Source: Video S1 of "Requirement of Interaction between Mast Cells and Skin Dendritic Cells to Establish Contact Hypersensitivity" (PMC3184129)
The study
The authors deplete mast cells in mice, test skin allergic responses to haptens, and co-culture mast cells with dendritic cells, both grown from mouse bone marrow, to ask whether and how the two cell types influence each other.

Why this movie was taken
It is the condition with non-stimulated dendritic cells; a companion movie uses dendritic cells pretreated with LPS and CCL21 for 1 h. Mast cells are loaded with the calcium dye Fluo-8 (green, brighter when intracellular calcium rises). Dendritic cells are labelled with TMRE (red). The caption calls both cells mast cells, apparently a slip; the text says the red cells are dendritic cells. The cells were mixed on glass coverslips at about 30°C. Fluo-8 and transmission images were recorded every 10 s; the text gives 1200 s of monitoring, but how much this file covers is not stated. Single small panel, no printed clock or scale bar.

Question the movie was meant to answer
What does the calcium signal of a mast cell do over time in the presence of a non-stimulated dendritic cell?

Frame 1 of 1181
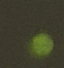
A mast cell sits alone at rest, round and apparently not spread on the glass, with Fluo-8 signal throughout its body and no TMRE-labelled dendritic cell in view. This is therefore the cell before any visible contact. Mast cells store histamine, proteases and other mediators in granules. In other work, IgE-receptor crosslinking, ATP and other stimuli drive phospholipase C to make IP3, which releases calcium from the endoplasmic reticulum; the emptied store is sensed by STIM1, which opens Orai channels, and the sustained entry supports degranulation and cytokine production. Fluo-8 reports the free calcium on which these steps converge.

Dendritic cells capture antigen and carry it to lymph nodes, and they could signal to mast cells by membrane contact or by secreted factors. The experiment asks whether a dendritic cell that has not been activated is enough to raise mast cell calcium, as a reference for the LPS- and CCL21-treated condition.

The signal is moderate and fairly even, with no local hot spot, which fits a resting cell. But Fluo-8 is a single-wavelength dye, so its brightness also depends on loading and cell thickness; only a change from this starting level will be informative.

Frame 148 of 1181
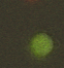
The mast cell keeps its calcium near the resting level while a dendritic cell comes into range but not into contact. Partway through the interval the margin of a TMRE-labelled cell enters at the edge of the field, and it then stays there, still more than one mast cell diameter away. TMRE accumulates in mitochondria with a membrane potential, so this is probably a living dendritic cell that crawled or drifted in; too little of it shows to tell which.

Fluo-8 brightness in the mast cell varies only slightly before and after the arrival, with no spike or spreading wave. Any factor the dendritic cell secretes has therefore not caused a visible calcium rise at this distance so far, although a small or brief rise could be missed. The mast cell stays round and in place. A faint, nearly dye-free outline beside it late in the interval may be a thin membrane protrusion, but it is too weak to identify.

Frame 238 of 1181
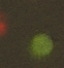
The mast cell shows a brief calcium rise without any visible contact, then returns to baseline. Fluo-8 brightens across the whole body by about a third within one recording step, stays up for only two recorded images, roughly 20 s at the stated 10 s interval, and drops back in one step. It ends slightly below its earlier level. The background does not brighten with it, which favours a real rise, although with one cell in view a change in focus cannot be fully excluded.

The rise comes as the first dendritic cell withdraws from the field, and it is over before a strongly TMRE-labelled cell appears on another side, about one mast cell diameter away. Neither cell touched the mast cell, so this is probably a spontaneous store release cleared by calcium pumps; a secreted factor or a neighbour outside the field remains possible. The short duration argues against the sustained store-operated entry that supports degranulation. The new arrival may be the same dendritic cell or another, and so far evokes no visible rise.

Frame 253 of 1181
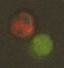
The dendritic cell has now come up to the mast cell, and the mast cell has not yet answered with a calcium rise. The dendritic cell crosses roughly its own diameter between one recorded image and the next and arrives with its margin touching or almost touching the mast cell; membrane contact cannot be resolved here. At the stated 10 s interval, the move took about 10 s. That is faster than dendritic cells usually crawl, and this one is round with no obvious leading edge. It was also blurred before and is sharper now, so it probably drifted or settled in, rather than migrating toward the mast cell.

TMRE fills a patchy mass in the half of the dendritic cell nearer the mast cell and spares a rounded region, probably the nucleus. This fits polarised, living mitochondria. Fluo-8 stays near baseline, with no bright patch at the facing edge, but a single recorded image is all there is of close apposition so far.

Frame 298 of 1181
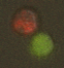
The mast cell stays close to its calcium baseline while the dendritic cell remains beside it. Fluo-8 looks slightly stronger in the current image, but this is a single image and within the earlier variation, so it is not yet a response. Signal does not concentrate at the facing edge, where calcium entry triggered by local contact might first show. At the stated 10 s interval this adds only about 30 s of apposition, too short to rule out a delayed response.

The dendritic cell keeps shifting a little around the mast cell, by a small fraction of its diameter at each recorded step, without the distance between the cells changing much. It may be loosely adhering and pivoting, but settling on the glass would look similar. Its TMRE-rich mass still faces the mast cell, and its mitochondria remain polarised. The spared region, earlier read as probably nucleus, is now less sharply outlined, perhaps because the cell rolled or changed focus; that identification is therefore less secure.

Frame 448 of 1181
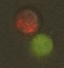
The mast cell still shows no sustained calcium rise, although the dendritic cell has now stayed beside it for about 130 s at the stated 10 s interval. Fluo-8 fluctuates modestly and ends near its starting level. The highest point is a single recorded image midway through the interval, about a quarter above the average while the cells are together and well below a plateau in length, so it could be a very brief rise or noise. No signal builds up at the facing edge. Longer apposition therefore weakens the idea that this unstimulated dendritic cell quickly triggers store-operated entry, but a small, brief or late response remains possible, and so does the absence of true membrane contact.

The two cells hold nearly the same spacing, so the dendritic cell is probably held by the glass, the mast cell or both. The hold seems loose, because its TMRE-rich side turns slowly, by some 20 degrees, away from facing the mast cell directly; mitochondria shifting inside a still cell would look similar. The mitochondria stay polarised; a brief TMRE-channel increase also lifts the empty background, so it shows neither a mitochondrial change nor dye transfer into the mast cell.

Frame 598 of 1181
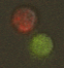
The mast cell keeps its calcium near baseline while the dendritic cell stays close and then eases slightly away. Fluo-8 brightness wavers by no more than before and ends slightly lower than it began, with no spike or plateau. The somewhat stronger signal on the side facing the dendritic cell is within the usual mottling, so it does not show local entry. At the stated 10 s interval, the pair has now been together for about 230 s, which further weakens the case for a sustained response to this unstimulated partner.

The dendritic cell's retreat is small and mostly late, and it opens a narrow gap between the bodies, about a fifth of a cell diameter. Firm attachment to the mast cell is therefore less likely, although a thin, unresolved tether could remain. The dendritic cell's TMRE-rich mass shifts further round, so it now faces partly past the mast cell, by rotation or mitochondrial movement. It stays bright, so its mitochondria remain polarised.

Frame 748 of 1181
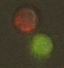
The mast cell now shows a calcium rise, its second clear one, and it is still up at the current frame. Fluo-8 first stays level or dims slightly, takes a small first step up, then brightens across the whole body to about a third above its earlier level and holds there over three recorded images, roughly 30 s at the stated 10 s interval. Neither the background nor the TMRE signal brightens to match, so a real rise is likely. It is not stronger at the edge facing the dendritic cell, which suggests release from stores throughout the cell, though entry that spread between recorded images would look the same.

The dendritic cell backs off slightly, then returns and narrows the gap. The first step up falls when the two bodies are farthest apart since they paired, and the rise has levelled off before the gap is narrowest. Renewed body contact is therefore an unlikely trigger for the onset, although an unresolved process or a secreted signal could still act, and the earlier rise also came without contact. Spontaneous release remains plausible. Whether this rise decays or persists will show if sustained store-operated entry has followed.

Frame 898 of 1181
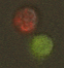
The mast cell's second calcium rise climbs further, peaks and then collapses, so it is a transient and not a lasting plateau. Fluo-8 brightens across the whole body to about three quarters above its level before the rise, then falls most of the way back between two consecutive images, about 10 s, and settles over the next several. Counting its earlier shoulder, the elevation lasted roughly 60 to 70 s, about three times as long as the first rise. The abrupt fall probably reflects calcium pumping and store refilling once release or entry stopped. In other work on mast cells, repeated brief transients pair store release with store-operated entry (PMC4067216), so brief Orai entry could have contributed here; sustained entry is not supported.

The dendritic cell remains close throughout, retreating only slightly by the end, so its proximity alone does not hold calcium up. A pale, dye-poor speck appears at the facing edge as calcium climbs, is clearest at the peak and has nearly gone in the next image. It could be a short-lived protrusion or debris, and does not establish contact. The dendritic cell's TMRE-rich patches shift but stay bright, consistent with polarised mitochondria.

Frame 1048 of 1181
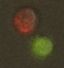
The mast cell does not repeat its large calcium transient; Fluo-8 stays low at first, then drifts up by about a fifth over the later images, across the whole body. Over the same period the cell tightens clearly, losing nearly a fifth of its projected area, while the neighbouring dendritic cell keeps its size, which argues against a field-wide focus change. Packing the same dye into a rounder, smaller outline would itself make the cell look brighter, and the total signal rises by less than the brightness does, so a modest calcium rise is possible but not established.

The dendritic cell remains next to the mast cell, and the narrow gap hardly changes. At the stated 10 s interval, roughly 100 s more of close proximity has produced neither another strong transient nor a clear plateau, so this unstimulated neighbour still does not appear to drive sustained store-operated entry. Faint, dye-poor irregularities at the mast cell's margin late in the interval, including the facing side, may be small ruffles, but they do not show a bridge between the cells. The dendritic cell's patchy TMRE stays bright, so its mitochondria are still polarised.

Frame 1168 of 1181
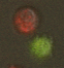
The mast cell ends the recording without a new transient. The slight upward drift in Fluo-8 noted last time has eased: the cell's total signal is back close to its level before the drift. The cell has stayed compact instead of spreading again, which probably explains why its body still looks a little brighter. The signal stays spread through the body, with mottling but no lasting patch facing the dendritic cell. Pale, dye-poor irregularities persist at the mast cell's margin, mainly away from its partner, and may be ruffles or small blebs, so they give no evidence of a directed contact.

The dendritic cell stays beside it across a narrow gap, and its TMRE-rich mitochondria shift slightly but remain polarised. Another TMRE-labelled cell edges into the field in the later part of the interval, too far away to touch and without a visible calcium response.

Over the whole movie, the mast cell made two clear transients, one without visible contact. With this single pair, an unstimulated dendritic cell nearby did not produce a sustained calcium rise, though it may have influenced the second transient.

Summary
A mast cell controls calcium by store release, entry across the plasma membrane and pumping; in other work, sustained store-operated entry supports degranulation. Here Fluo-8 reports a round mast cell that stays mostly near baseline. The file holds 80 distinct images, each repeated for about 15 frames, so at the stated 10 s interval it spans about 790 s, roughly 0.67 s per frame.

The mast cell begins alone. A TMRE-labelled dendritic cell comes into range at about 60 s without contact, then withdraws. At about 130 s the mast cell makes a brief, whole-cell calcium rise lasting about 20 s. By about 170 s a dendritic cell lies touching or nearly touching it, having crossed its own diameter in one step and so probably drifted in. This neighbour stays close to the end, its mitochondria still polarised.

The mast cell remains near baseline for about 300 s of proximity, then makes a longer rise: a shoulder from about 470 s, a peak near 530 s, and a collapse within about 10 s, 60 to 70 s in all. It later tightens, losing nearly a fifth of its projected area, and its margin becomes less regular, without a new transient. The pumps probably cleared both transients.

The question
Beside a non-stimulated dendritic cell, the mast cell held calcium near baseline for most of about 620 s, with one clear transient and no lasting plateau. The movie answers this partly. Frames 253, 448, 898 and 1168 show the near-baseline state; the second rise appears at frame 748 and peaks and falls before 898. An earlier transient between frames 148 and 238 occurred without visible contact, so transients need no touching neighbour. The second began when the gap between the cells was widest since they paired, which makes renewed body contact an unlikely trigger but does not exclude a secreted signal or a thin process. In the companion movie with stimulated dendritic cells, one mast cell makes four strong transients in 46 images, against two in 80 here; this suggests more frequent signalling, but each movie shows one responding mast cell, and peak heights there are clipped and displayed differently. Brief transients do not exclude store-operated entry, because in other work on mast cells calcium oscillations combine release with such entry (PMC4067216). One pair, unresolved contact and no calibration limit the answer.

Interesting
1. The mast cell's second transient lasted about three times as long as its first. Its peak was only slightly brighter, but it started from a lower level, so its relative rise was about twice as large. It also climbed in two stages. It could reflect fuller stores, brief Orai entry or a weak dendritic-cell signal. The rise is likely real; its cause is unknown. Record many isolated and paired mast cells, with calcium-free medium or Orai inhibition, or with dendritic-cell supernatant.

2. The mast cell becomes smaller, with a rougher margin and pale specks around it, beginning about 80 to 100 s after its second transient ends. The dendritic cell keeps its size, so a field-wide focus change is unlikely. This could mean rounding, ruffling, blebbing or limited granule release. I have low confidence in any one. Image in three dimensions with a membrane dye, a viability dye and a surface granule marker such as annexin V or CD63.

3. The dendritic cell's brightest mitochondria faced the mast cell on arrival, then swung slowly until they pointed about 45 to 50 degrees away from it. This argues against lasting polarisation toward the partner and fits slow turning of a loosely held cell, or drift of mitochondria around the nucleus. Confidence is low, from one cell. Label nucleus and centrosome, and compare solitary cells, mast-cell pairs and bead pairs.

